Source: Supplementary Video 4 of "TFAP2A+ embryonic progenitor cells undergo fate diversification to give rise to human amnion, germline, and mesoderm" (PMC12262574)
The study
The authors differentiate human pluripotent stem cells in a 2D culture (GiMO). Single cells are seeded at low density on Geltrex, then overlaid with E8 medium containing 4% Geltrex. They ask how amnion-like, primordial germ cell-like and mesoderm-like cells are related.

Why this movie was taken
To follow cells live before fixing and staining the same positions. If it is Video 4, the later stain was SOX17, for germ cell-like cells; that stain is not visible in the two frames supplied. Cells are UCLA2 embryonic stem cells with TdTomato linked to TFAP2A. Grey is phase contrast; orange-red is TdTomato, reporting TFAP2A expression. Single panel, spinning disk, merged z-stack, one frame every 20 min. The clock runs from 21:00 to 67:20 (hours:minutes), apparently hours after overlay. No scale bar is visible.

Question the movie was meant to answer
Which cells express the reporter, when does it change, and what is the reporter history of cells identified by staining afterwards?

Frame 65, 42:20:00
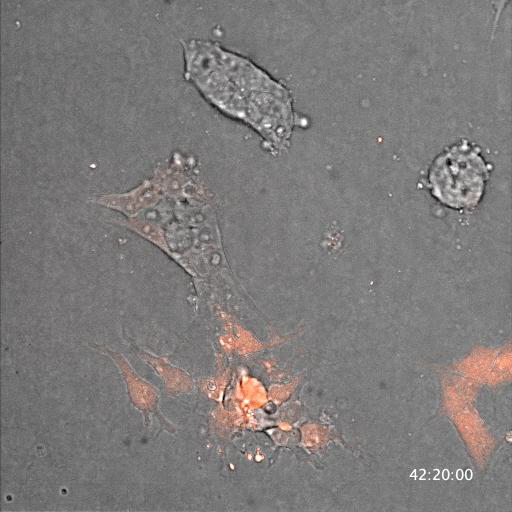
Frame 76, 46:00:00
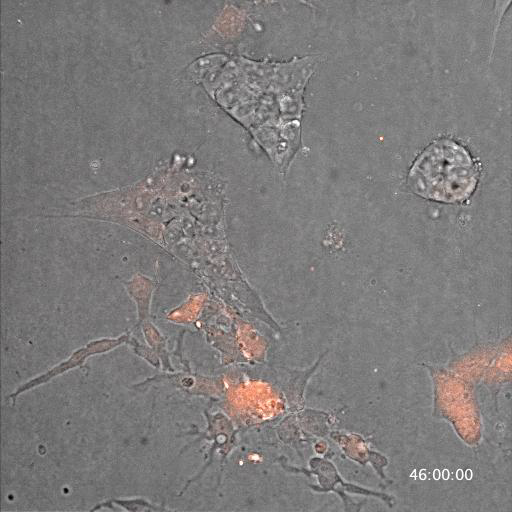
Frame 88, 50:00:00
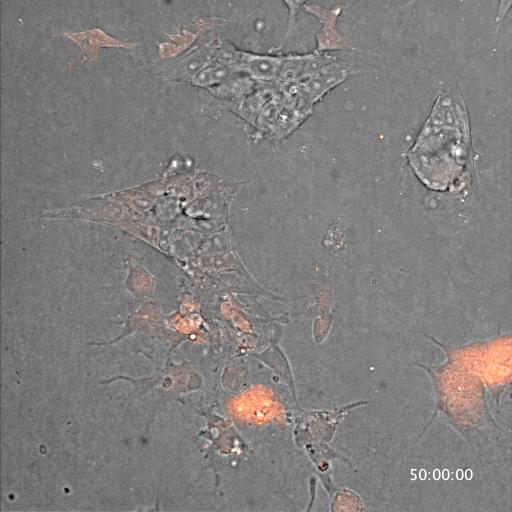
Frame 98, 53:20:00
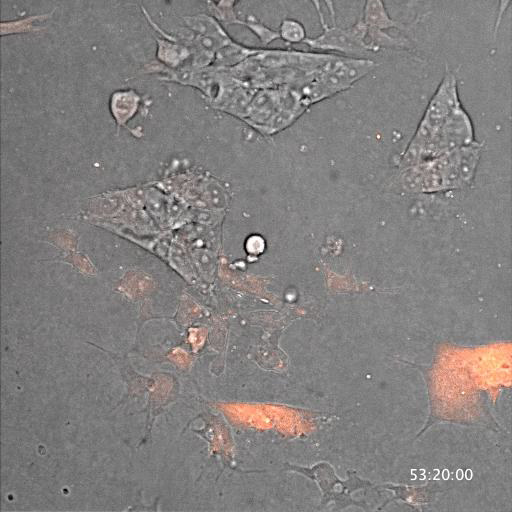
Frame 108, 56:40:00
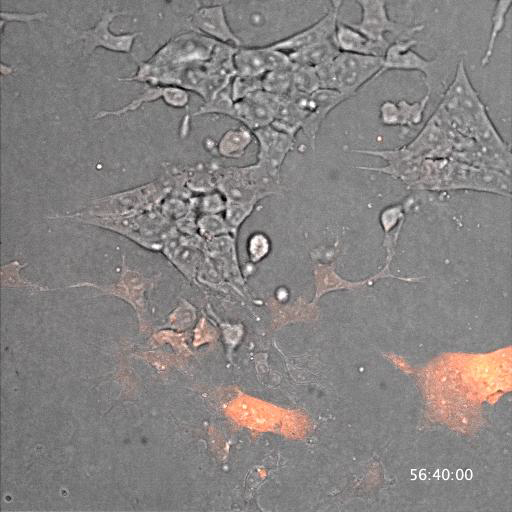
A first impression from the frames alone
One TFAP2A-high island yields both large, flat, bright cells that stay and small, pale, motile cells that leave. Seen: from about 38:40 several reporter-positive cells leave this island as branched or spindle-shaped migrants, while a bright core stays, broadens and keeps strong TdTomato to 67:20. One leaver, followed by its inclusion, regains most of its brightness when it rounds at 55:20. So at least some motile cells carry a TFAP2A history and are pale partly because they are thin. Known: TFAP2A is expressed in progenitors of both amnion-like and germ cell-like cells. Inference: the island is a local branch point between a cohesive state (perhaps amnion-like) and an EMT-like state (mesoderm-like or germ cell-like). Whether the island is clonal is not known.

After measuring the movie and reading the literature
One reporter-bright island: some cells stay, others leave
In one small island of human stem cells carrying the TFAP2A reporter, a bright core stays put while paler cells crawl away, and six rounded motile cells near it all held less reporter than the two rounded core cells that could be compared.

What could not be tested comes first. There is no clonal label, no ISL1 or GATA6 stain in this field, and no full lineage. So 'one source, two fates' is open, and the cause of the lower reporter is unknown.

What is seen concerns one island. From 38:40 several TdTomato-positive cells stretch out to the left and upward, detach and crawl away, while a bright core stays. Two core cells round and divide. The core's bright area about doubles between 42 and 61 h, then falls below its starting size by 67:20, partly perhaps because the whole field dims.

The reader's supporting detail fails. The leaver that rounds at 55:20 reaches only 38% of the flat core's brightness. Rounded cells give a fairer comparison because shape is matched. Six of six rounded motile cells read 51-84, below two of two rounded core cells (161, 215) and two of two readings in the island before departure (110, 120, perhaps inflated by overlap); a reporter-negative-looking round cell reads 16. Thinness therefore explains part of the paleness, not all of it. Only one of the six is followed from the island with good confidence and one more back to about frame 66; four are assigned by position.

Several results cut against a simple reading. Motile cells do not dim steadily, and one at frame 83 is nearly as bright as before departure. The inclusion cell brightens again before it rounds. Some leavers come from the island's dim side, and the island is already mixed by 21-29 h. Different cells may simply have had different starting levels.

The paper supplies most of the biology. Its earliest GATA6-positive mesoderm-like cells come from TFAP2A-positive colony cells at about 47 h and mostly repress TFAP2A after leaving; its scheme keeps TFAP2A high in amnion-like cells. Figure 4f-g is this field: the right island is marked germ cell-like, and the central core is reporter-positive and mostly SOX17-negative, with one or a few positive nuclei at its right end. Amnion-like is the best guess for the core, mesoderm-like for most leavers; both are inferences.

Neither of the two other fields shows the whole pattern. Bright flat cells persist in the ISL1 field; no bright core survives in the GATA6 field.

The finding mostly illustrates what the paper concludes. What is left is both behaviours beside one another in one island and a small shape-matched measurement. Clonal labels with ISL1 and GATA6 staining would decide it.

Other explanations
1. Leavers pale only because thin. For: the inclusion cell's mean rises from about 27 (spread) to about 52 (rounded). Against: 6 of 6 rounded motile cells stay below 2 of 2 rounded core cells, at 24-52%. Explains part; as the whole story 0.08.
2. Pre-existing mosaic: stayers and leavers descend from different cells, so no branch point. For: bright and dim cells coexist by 21-29 h, some leavers come from the dim part, and colonies start from plated single cells that could aggregate. Against: left and upper leavers draw out of the bright portion. Not excluded; 0.5.
3. Leavers are germ cell-like. For: scattered SOX17+ single cells in Fig. 4g. Against: most pale cells near the core show no visible SOX17; the marked germ cell-like group is the right island. 0.1 for most leavers.
4. Bleaching, focus or display change. For: late fall of core and field maximum together. Against: right island and core brighten while motile cells in the same frames stay dim. 0.04 for the stayer/leaver difference; a real possibility for the drop after frame 133.
5. Core brightness from debris or dying cells. For: bright granules and fragments, frames 63-80. Against: whole-cell signal in 2 core cells that round. 0.1.

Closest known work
Nearest: PMC12262574 (source, opened): same system; first mesoderm-like leavers repress TFAP2A, amnion-like cells keep it. Left as new: only that one island shows both behaviours side by side, plus a small shape-matched comparison (6 motile, 2 core events). PMC10203729 (opened at passages): amnion and germ cells arise from similar TFAP2A-positive progenitors; mesoderm bifurcates from streak-like progenitors; single-cell pseudotime in embryoid bodies, no tracking. PMC10326346 (not opened, search abstract): basement-membrane overlay raises TFAP2A and EOMES. PMC11272160 (not opened, search abstract): BMP-driven amnion specification.

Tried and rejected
Summed signal across rounding: inconclusive (flat at 103-104 but jumped at 102-103, and rose 35,014 to 46,559 on rounding at 68-69), so clipped faint parts and neighbours matter. Steady dilution with time: not supported by 66, 51, 62, 84, 51, 52. Automatic tracking of left leavers lost identity after frame 71. A disc at frame 138 missed its cell and was discarded. Pale-area counts in Supplement 7 unusable, raised background. Supplement 5 as a repeat: rejected, same field.

